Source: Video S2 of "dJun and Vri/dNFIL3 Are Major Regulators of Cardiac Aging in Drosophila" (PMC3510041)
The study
The authors compare gene expression in young and aging adult fly hearts, then use adult heart-specific gene manipulation and drug treatment, with filming of the heart in intact flies, to test what influences heart performance with age.

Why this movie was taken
It is one of three control movies (10, 45 and 60 days old) illustrating the imaging assay. It shows a 45-day-old male, w/Y;UAS-mitoGFP/+; Hand-GS/+, with no other transgene. The heart-specific, RU486-inducible driver expresses mitochondria-targeted GFP, so the bright signal labels the cardiac tube. The fly is anaesthetised (triethylamine), fixed by its wings and filmed through the cuticle under UV light on a stereomicroscope. Single greyscale panel. The paper's recordings were 1000 frames at 32 frames/s; the movie's stated speed is 10 frames/s. The file has 1000 frames but only about 500 are distinct, so the real time per frame is uncertain. No clock or scale bar is mentioned.

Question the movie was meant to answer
How does the heart beat in an intact control fly of this age, in rate, regularity and diameter, compared with other ages?

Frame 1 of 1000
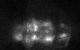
The adult fly heart is a muscular tube beneath the dorsal abdominal cuticle, only one cardiomyocyte thick on each side. Its paired cells carry circular myofibrils that squeeze the lumen at each systole and drive hemolymph toward the head. Valves divide the tube into chambers, and ostia let hemolymph back in as it relaxes in diastole. The beat is myogenic: calcium and potassium currents in the muscle pace it, while nerves and peptides adjust rate and direction. Mitochondria packed among the myofibrils supply the ATP, and here they carry the GFP. In other work, Hand drivers are also active in the pericardial cells, the nephrocytes flanking the tube, so some rounded patches may be those cells.

In this 45-day-old, middle-aged to old male, the mitoGFP forms two roughly parallel bands of bright patches along a dimmer strip, which is probably the lumen between opposite walls. The dark break across the bands probably reflects pigmented cuticle or a segment boundary rather than missing heart muscle.

One frame cannot place the heart in systole or diastole. The coming frames test how often and how evenly the walls approach and separate, since in other studies aging fly hearts slow and become arrhythmic.

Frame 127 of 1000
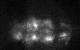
The heart beats fast from the start: about 15 squeezes fall between frame 1 and frame 127, many only 4–8 movie frames apart. Frames 43 and 85 are two of them, when the opposite walls draw together and the dim strip between them fills with mitoGFP signal. This supports the strip being the lumen. Most beats start before the lumen has fully reopened, and it rests wide only briefly, around frames 67–75 and 89–99. Frame 127 is late in relaxation after a squeeze at 121.

As the circular myofibrils shorten, the cardiomyocytes probably thicken and crowd their mitochondria into a smaller area. Beside the middle patches the signal more than doubles, yet the whole heart brightens by only about a fifth. GFP therefore moves or is seen better rather than being newly made, which could not happen this fast. The rise is strongest in the broad chamber on one side of the dark break and weaker in its neighbour, so wall movement or visibility differs along the tube.

Relaxation probably lets the elastic suspension pull the walls apart, drawing hemolymph through the ostia. The intervals already look unequal, though their real duration is uncertain.

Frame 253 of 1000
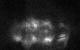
The heart keeps beating in an uneven pattern, with about a dozen squeezes in this interval. Those at frames 133, 139, 145 and 151 are evenly spaced, 6 movie frames apart. They then spread out to 159, 167 and 179, and the lumen rests wide at 183–193. A longer, stepwise squeeze from 195 to 203 follows, then weaker closures near 211 and 229 and fuller ones at 237 and 247. The pacemaker can therefore run steadily for several beats before its timing changes.

Different parts of the tube are most closed at different moments. At frame 169, just after the peak at 167, the paired wall patches in the middle of the broad chamber are still close although the stretch nearer the dark break has begun to reopen. At 211, as the walls draw in again, that stretch is narrowed while the paired patches are further apart. The middle cardiomyocytes probably shorten and release a little after their neighbours, as expected if depolarisation spreads along coupled muscle.

Frame 253 is again near full opening, with the walls slightly wider apart than at 127. The mitoGFP patch beyond the break shifts with each squeeze, so its tissue moves with the beat.

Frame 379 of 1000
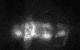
The heart alternates rests with runs of crowded beats. After a squeeze at frame 261 it rests wide at 267–277, then fires a run of about nine squeezes from 281 to 335 with only partial refilling between them. It rests again from 339 to 355, gives one abrupt beat at 357, refills, and starts another run at 373. Frames 358 and 379 thus belong to separate beats, with full opening around 363–369 between them. Crowded beats beside long diastoles are a real unevenness of rhythm on the movie's clock.

The second run shows the order of contraction. At 371 the walls near the dark break are already drawing in while the middle patches are still far apart. At 373 the tube is closed with a full flare, and by 375 the flare has weakened and a curved mitoGFP band links the middle. The squeeze renews at 377, and 379 repeats the linked, weaker-flare state. The middle cardiomyocytes therefore probably close late. A valve pair is a less likely identity: larval valve cells seal the lumen in diastole and open it in systole (PMC11925464), the opposite of these patches.

Near the break both walls move inward by about the same amount.

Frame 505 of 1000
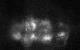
The heart beats in short clusters separated by single beats and rests. Squeezes come at frames 383 and 387, singly at 405, close together at 413 and 417, singly at 433, crowded from 445 to 463, and again at 493, 497 and 503. Between them the lumen rests wide at 393–403 and for a long spell at 469–491, when it is broader than at any earlier moment. The muscle can therefore relax completely, and the irregularity lies in when it is excited rather than in a contracture-like failure to relax.

Frames 421 and 505 look nearly alike because they catch the same phase: each comes just after a squeeze, when the walls are already parting and the middle mitoGFP patches still point inward. They are relaxations, not weak beats or the start of a contraction. The middle cardiomyocytes, slow to close, are probably also slow to let go. Beyond the dark break, the patch blurs and shifts with squeezing, so that segment moves nearly in step.

The long rest may be a pacemaker pause or, as a guess, a change of beating direction; adult flies reverse flow periodically (PMC11925464), but no flow is visible here.

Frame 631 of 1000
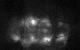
The heart gives three clusters of beats and then slows to single beats between rests. Squeezes crowd together at frames 521–531, 553–561 and 573–581, with a brief single beat at 547; after 589 the beats at 607 and 625 stand alone, each followed by a wide diastole. Near the dark break the outer wall spacing falls by roughly a third in a strong squeeze and returns to nearly the same width each time. That consistent diastolic width suggests steady resting tone and suspension even though timing varies.

At frame 526 the middle mitoGFP patches are nearly joined without a strong flare, within a sustained squeeze that began with a full flare at 521. At 547 the tube has just closed from a wide rest and flares, yet these patches are still distinct. The flare therefore marks the start of systole and the middle band its later phase, as if contraction reaches the middle after its neighbours.

The flare keeps nearly the same straight edge from beat to beat, so I now give more weight to wall tissue sliding under clearer cuticle than to mitochondrial crowding alone. Runs separated by long diastoles favour irregular rhythm, although real time per frame is unknown.

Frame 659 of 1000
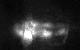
The heart fires a fast run with very little filling. From wide diastole up to frame 635 it is tightly closed by 637, half reopens at 639, and then squeezes again at 641, 647, 653 and 659, only 4–6 movie frames apart. Between these beats the lumen never regains its resting width. The cardiomyocytes are probably re-excited before calcium has been cleared, so successive twitches partly fuse and little hemolymph can enter.

The run repeats an order within each beat. At 641 the flare is full and the middle mitoGFP patches are still distinct; at 643 the flare weakens while the middle joins. The same happens from 651 to 653. In the partly open state around 649–650 the middle patches are still close together although the stretch near the dark break has widened. The middle, or cells attached there, therefore closes after the flaring region and lets go after its neighbours, as a contraction spreading through coupled muscle would do.

The close spacing here, set beside the lone beats just before 631, strengthens the case that this heart's rhythm is uneven rather than simply slow.

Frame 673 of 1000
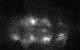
The heart squeezes once more before it relaxes to wide diastole. After the full systole at frame 659 it has only half reopened at 661 when the walls close again at 663; it then opens steadily over about 10 movie frames to 673. The beat at 663 comes about as early as those of the run before it, and the full diastole that follows ends that run.

The flare fades within one or two frames of each squeeze, while the walls have only begun to part. GFP itself cannot turn over that fast, so this again favours tissue sliding under clearer cuticle, with some uncrowding of mitochondria.

Around 665 the middle mitoGFP patches are still close, one of them drawn out inward, although the stretch near the dark break has already widened. They then separate steadily to 673 as they become compact. Calcium removal in the cardiomyocytes probably lets the elastic suspension pull the walls apart, with the middle letting go last. Shortening takes about two frames and lengthening several times longer, as expected if contraction starts abruptly but relaxation waits on calcium removal.

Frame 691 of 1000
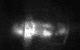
The heart makes one weak and then two strong contractions. From wide diastole at frame 673 the walls draw in at 675–677 but stop short of full closure, with a partial flare, and are open again by 679. After a short rest the tube closes hard at 685, has largely reopened by 687, and closes hard again at 689–691. The weak squeeze is followed over consecutive images, so it is probably a real partial beat, although a brief peak could still fall between them. Less calcium may have been released, or the muscle may not have fully recovered from the preceding run.

The strong pair is two beats rather than one prolonged systole, because the lumen opens most of the way between them. They are only 4–6 movie frames apart, so the second comes before filling is complete, yet it is as tight as the first. An incompletely filled chamber therefore still contracts fully.

When the walls first draw in at 675, and again at 685 and 689, one wall flares while the middle mitoGFP patches are still distinct; by 691 they join. The middle therefore again closes late. Unequal strength and unequal intervals together strengthen the hint of arrhythmia.

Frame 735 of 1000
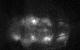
The heart finishes one crowded run, twitches weakly, gives a double beat and then rests. After the systole at frame 691 it only half reopens before closing again at 695 and 699. The lumen is open at 703–705, narrows partly at 707–709 with a modest flare, and reopens. From that nearly relaxed state it closes abruptly at 717, half opens, and squeezes again at 721. It then refills slowly and is wide by 735, so these cardiomyocytes still recover fully after hard squeezes.

At 698 the flare has gone and the walls are parting, but the middle mitoGFP patches are still close together. At 713, after the weak squeeze, they are still dim and displaced inward. Both are relaxation states in which the middle is late to let go. At 720 one wall flares while the middle patches remain distinct, as at 685 and 689; this is the second beat of the pair, caught while it is contracting.

The partial squeeze at 707–709 resembles the one at 675–677, so weak beats recur. Runs 4 movie frames apart and single partial beats within the same short span strengthen the evidence for irregular rhythm.

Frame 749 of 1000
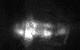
The heart rests in diastole, then contracts abruptly. From frame 735 to 747 the walls and mitoGFP patches barely move apart from slight further widening, so the cardiomyocytes stay relaxed and the elastic suspension holds the lumen open. By 749 the walls have swept in and one flares strongly. Since only about half the frames are distinct, that near-full shortening may span a single real image. Pacemaker depolarisation probably reached threshold and spread rapidly through the coupled muscle, because the segment beyond the dark break has also moved inward.

This quiet stretch is sampled closely enough to make a hidden twitch like that at 675–677 unlikely. It is one of several long diastoles in this heart, and against the quick cycles around 685–721 it strengthens the evidence for unequal intervals and irregular rhythm.

At 749 the middle patches are still distinct despite the flare. Coming straight from diastole, this shows again that the flaring region closes before the middle does.

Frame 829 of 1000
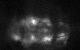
The heart fires many separate beats and then refills fully. The squeeze at frame 749 is followed by others at 755, 761 and 765, about 4–6 movie frames apart, with partial reopening each time. The squeezes at 749 and 762 are therefore not one held systole: the tube is repeatedly re-excited before it can fill. The lumen opens by 776–779, closes again at 781, 791, 803, 811 and 821, and is wide at 829 with compact, well-separated mitoGFP patches.

At 789 the middle patches are joined while the flare is weak and the stretch near the dark break is only partly narrowed, and the tube then tightens further to 791. This follows a partly relaxed state at 787, so here the middle closes with or slightly before full contraction, unlike the usual order. Starting from incomplete relaxation, the middle has less distance to travel, which may explain the exception.

At 816 one wall's middle patch is diffuse and displaced inward while the opposite patch stays compact. The preceding squeeze at 811–813 is easing, so this is late relaxation, as at 713.

Diastolic width still recovers. Beat intervals in this stretch run from about 4 to 16 movie frames.

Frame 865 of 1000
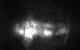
The heart beats in short single steps and then twice in close succession, shortening faster than it relaxes. It closes abruptly at frame 831, refills to wide diastole by 839, and closes at 841. The lumen is mostly open again at 843–845 before the next squeeze at 847, so these are two beats rather than one prolonged systole. Another full squeeze at 855 follows partial filling, and after reopening to 861 the tube closes at 863 and tightens further at 865.

Each closure is nearly complete between one distinct image and the next, while reopening takes several. Coupled cardiomyocytes probably shorten almost together once depolarised, whereas lengthening waits on calcium removal and elastic recoil.

At 841 the middle mitoGFP patches are distinct under the flare. By 851, as the squeeze at 847 eases, they are drawn close together although the flare is weak; at 853 they have parted. The patches are still separate at 863 and nearer together at 865, so the middle again closes after the flaring region.

The contraction at 865 is at least as tight as the others despite slightly less filling. Beats here lie about 6–10 movie frames apart, a moderately even stretch between the crowded runs and long rests.

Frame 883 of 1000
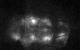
The heart squeezes two more times in quick succession before it can relax. From the tight systole at frame 865 it half reopens at 867, closes again with a full flare at 869, loosens, and closes a third time at 875; only then does it open steadily, reaching wide diastole by 883. The slow reopening is therefore a short burst rather than one sluggish relaxation. After the last beat, opening takes about 8 movie frames. Once calcium is pumped back out of the myofibrils, tension probably decays and the elastic suspension draws the walls apart.

At 871 the flare has gone but the middle mitoGFP patches are joined by a bright band, although the stretch near the dark break has begun to reopen. This is early release after the squeeze at 869, and the band parts by 873. It fits middle cardiomyocytes that shorten and release slightly later than their neighbours.

The beats at 865, 869 and 875 are only 4–6 movie frames apart, yet each still closes the tube. Early re-excitation is therefore recurring in this heart, and it costs filling time more than contractile strength.

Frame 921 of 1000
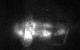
The heart rests, gives one isolated full beat, rests again and then beats twice close together. The lumen is wide from about frame 881 to 893, then closes almost completely at 895. It opens over the next 8–10 movie frames and stays wide to 911, closes hard at 913, and closes hard again at 921 before it has quite refilled. All three squeezes are strong with a full flare, so contractile strength is steady while the intervals differ, 18 movie frames and then 8.

The partly closed state near 896, with the middle mitoGFP patches drawn inward and little flare, is early relaxation after the squeeze at 895 rather than a weak beat. At 915 one middle patch is still displaced inward, which is likewise release after 913. The middle cardiomyocytes again let go late.

The shift from a long to a short interval without any loss of force suggests that the timing of excitation varies, from a changing pacemaker or early extra depolarisations, more than calcium release does.

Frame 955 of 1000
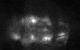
The heart runs through a burst of beats with little filling between them, then relaxes fully. After the squeeze at frame 921 it closes again at 925, 931, 937 and 945, about 4–8 movie frames apart, and reopens only part of the way each time. The cardiomyocytes are re-excited early, cutting each diastole short; the pauses in relaxation around 927–932 are therefore gaps between beats. From 937 to 941 the walls stay close, as if one squeeze were sustained or a second had fused with it.

The later closures look as tight as the first, so little contractile strength seems lost despite poor filling.

The order within a beat recurs: at 937 the flare is full and the middle mitoGFP patches are distinct, and at 939 the flare has weakened while they are linked.

The lumen is substantially open by 949 and wide by about 951. The muscle can still release within several movie frames once the burst stops, which argues against a steady relaxation defect. A crowded burst ending in a full diastole is the same pattern as the earlier runs, so grouped beating is a lasting feature of this heart rather than one odd event.

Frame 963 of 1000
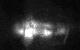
The heart pauses briefly in wide diastole and then contracts almost at once along its whole visible length. From frame 955 to 959 the compact mitoGFP patches barely move, so the cardiomyocytes stay relaxed. Any inward shift at 960 is slight, yet by 963 the outer wall spacing near the dark break has fallen by more than a third and the flare is full. Depolarisation probably crossed threshold and spread quickly through gap junctions, since the segment beyond the break has moved inward too.

Near the break both walls approach about equally. The patch at the opposite end of the chamber also moves toward its middle, perhaps through lengthwise pull by the longitudinal fibres known beneath the adult heart (PMC10744189), or tissue sliding under the cuticle.

The middle patches have merged into the flare, but too fast to order. About 18 movie frames separate this squeeze from the last one at 945, two to four times the intervals within the burst before it, which supports unequal diastoles.

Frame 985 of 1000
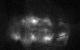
The heart fires another crowded group of contractions with little filling between them, then relaxes fully. After the squeeze at frame 963 the flare fades by 967, but the walls stay close. The flare partly returns at 969–971, the lumen reopens only partway at 973–974, and the tube clamps down again at 975–978. The cardiomyocytes were probably re-excited before calcium had been cleared, so successive twitches partly fused. The closures at 963 and 975–978 are clearly separate; the return at 969–971 could be an extra twitch or an unsteady, prolonged systole.

At 967 and 969 the middle mitoGFP patches are joined while the flare is reduced and the chamber is still narrow. The flare and full closure are therefore separable: the flaring region relaxes or slides back first while the middle remains contracted.

From 978 to 981 the patches part together with the walls, and the lumen is wide by 985. This release is brisk, within about 8 movie frames, though still slower than the closure at 963, which took about two.

Coming after a quiet diastole, this cluster again shows beats bunched between rests, although its cause and real timing remain unknown.

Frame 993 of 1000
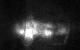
The heart contracts twice in quick succession soon after refilling. From wide diastole at frame 985 the walls are drawing in at 987, the tube is closed at 988–989, it has reopened partway by 991, and it clamps down again at 993. The two squeezes are only about 4 movie frames apart, so the second comes before filling is complete and yet is the tighter of the two. Calcium left from the first beat may strengthen it, as a guess.

At 987 the walls near the dark break have already come partway together while the middle mitoGFP patches are as far apart as in diastole. By 989 they form a band across the tube with only a partial flare. Shortening therefore probably begins beside the middle and reaches it slightly later, as in earlier beats. A joined band with a modest flare belongs to the height of this squeeze rather than to its start.

The patch at the far end moves toward the middle with each squeeze, so lengthwise shortening or sliding accompanies narrowing.

The closures at 963, 975, 989 and 993 lie 12, 14 and 4 movie frames apart, so beats in this stretch are not even.

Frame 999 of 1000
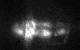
The heart begins to release one systole and is re-excited almost at once, ending the movie in another contraction. By frame 995 the flare has faded, but the walls near the dark break are still close and the middle mitoGFP patches are still joined, so the chamber remains contracted after the flaring region has moved back. By 996–997 the patches have parted and the walls have opened only partway. Filling is therefore incomplete when the tube closes again with a strong flare at 999.

The squeeze at 999 is about as tight as a typical systole, though slightly looser than the one at 993. It may be a little weaker or still building as the movie stops.

This closure follows the last by only about 6 movie frames, and that one followed another by 4. With the long diastoles seen earlier, such as 735–747, bunched beats with curtailed filling support irregular rhythm in this fly. Uneven frame capture could distort single intervals, and the rate in real time stays unknown.

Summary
The fly heart is a myogenic tube. Depolarisation spreads through coupled cardiomyocytes, circular myofibrils squeeze hemolymph along, and elastic suspension reopens the lumen so that ostia can refill it. MitoGFP-labelled walls show this cycle about 100 times. Frame 1 is only partly dilated; frame 631 is near full diastole. Strong systoles bring the outer walls near the dark break about a third closer together, nearly equally from both sides, and the segment beyond moves inward too.

The flare in systole probably comes mainly from tissue sliding under clearer cuticle, with some mitochondrial crowding: its edge stays almost fixed, and the whole heart brightens by only about a fifth. Contraction is often nearly complete between one distinct image and the next (747–749, 961–963), while reopening after the last beat of a group takes roughly 4 to 14 movie frames. Beats come in groups 4–8 movie frames apart with incomplete filling (281–335, 637–663, 749–765, 921–945), separated by rests (339–355, 469–491, 735–747) and by single beats (607, 625, 895). A few squeezes are only partial (677, 709). The movie ends in systole, but wide diastole returns throughout.

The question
The movie answers this largely for rhythm and partly for the rest. The heart beats vigorously, with no lasting arrest or failure to relax. Rhythm is uneven: intervals range from 4 to 30 movie frames, median 8. If 32 movie frames equal one second, that is about 3 beats per second on average and 4–8 within groups; if instead 32 distinct images equal one second, both double. Diameter is only relative, since there is no scale bar or clear lumen edge; outer spacing falls by about a third and hardly changes during the movie. Counted the same way, the 10-day-old fly's movie has about 170 contractions, at intervals near the sampling limit, with only one rest of 10 frames or more. The 60-day-old has about 110 contractions, with rests like those here. One fly per age cannot show an age effect, but slower, less even beating at 45 and 60 days fits reports of slower rate, more ectopic beats and more pauses in 60-day-old fly hearts (PMC4087024). Triethylamine raises heart rate in mosquitoes (PMC3713048), so anaesthesia may shift these rates.

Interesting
1. The middle mitoGFP patches usually close after the flaring region and are slower to part: at similar wall spacing they lie closer together in relaxation than in contraction (compare 987 with 665 and 871). A spreading contraction or slower-relaxing cardiomyocytes could explain this. A valve is less likely, because larval valve cells seal in diastole and open in systole (PMC11925464), though adult valves may differ. The lag is moderately sure; the cells' identity is a guess. Valve markers with high-speed confocal or OCT imaging would test this.

2. Beats are grouped, and many restart before the lumen has refilled, yet closure stays tight. Early re-excitation, a varying pacemaker or periodic reversal of beating direction could cause this; flow is not visible. The grouping is fairly sure in movie frames, its cause unsure. Simultaneous calcium and wall recording, with potassium-channel manipulation and flow tracing, would test it.

3. The patch at the far end of the broad chamber moves lengthwise in systole (961–963; compare 631 with 921). Longitudinal fibres may pull it, or tissue may slide under the cuticle. The movement is fairly sure, the cause unsure. Imaging fixed cuticle landmarks alongside labelled longitudinal muscle, or cutting that muscle in semi-intact hearts, could separate these.

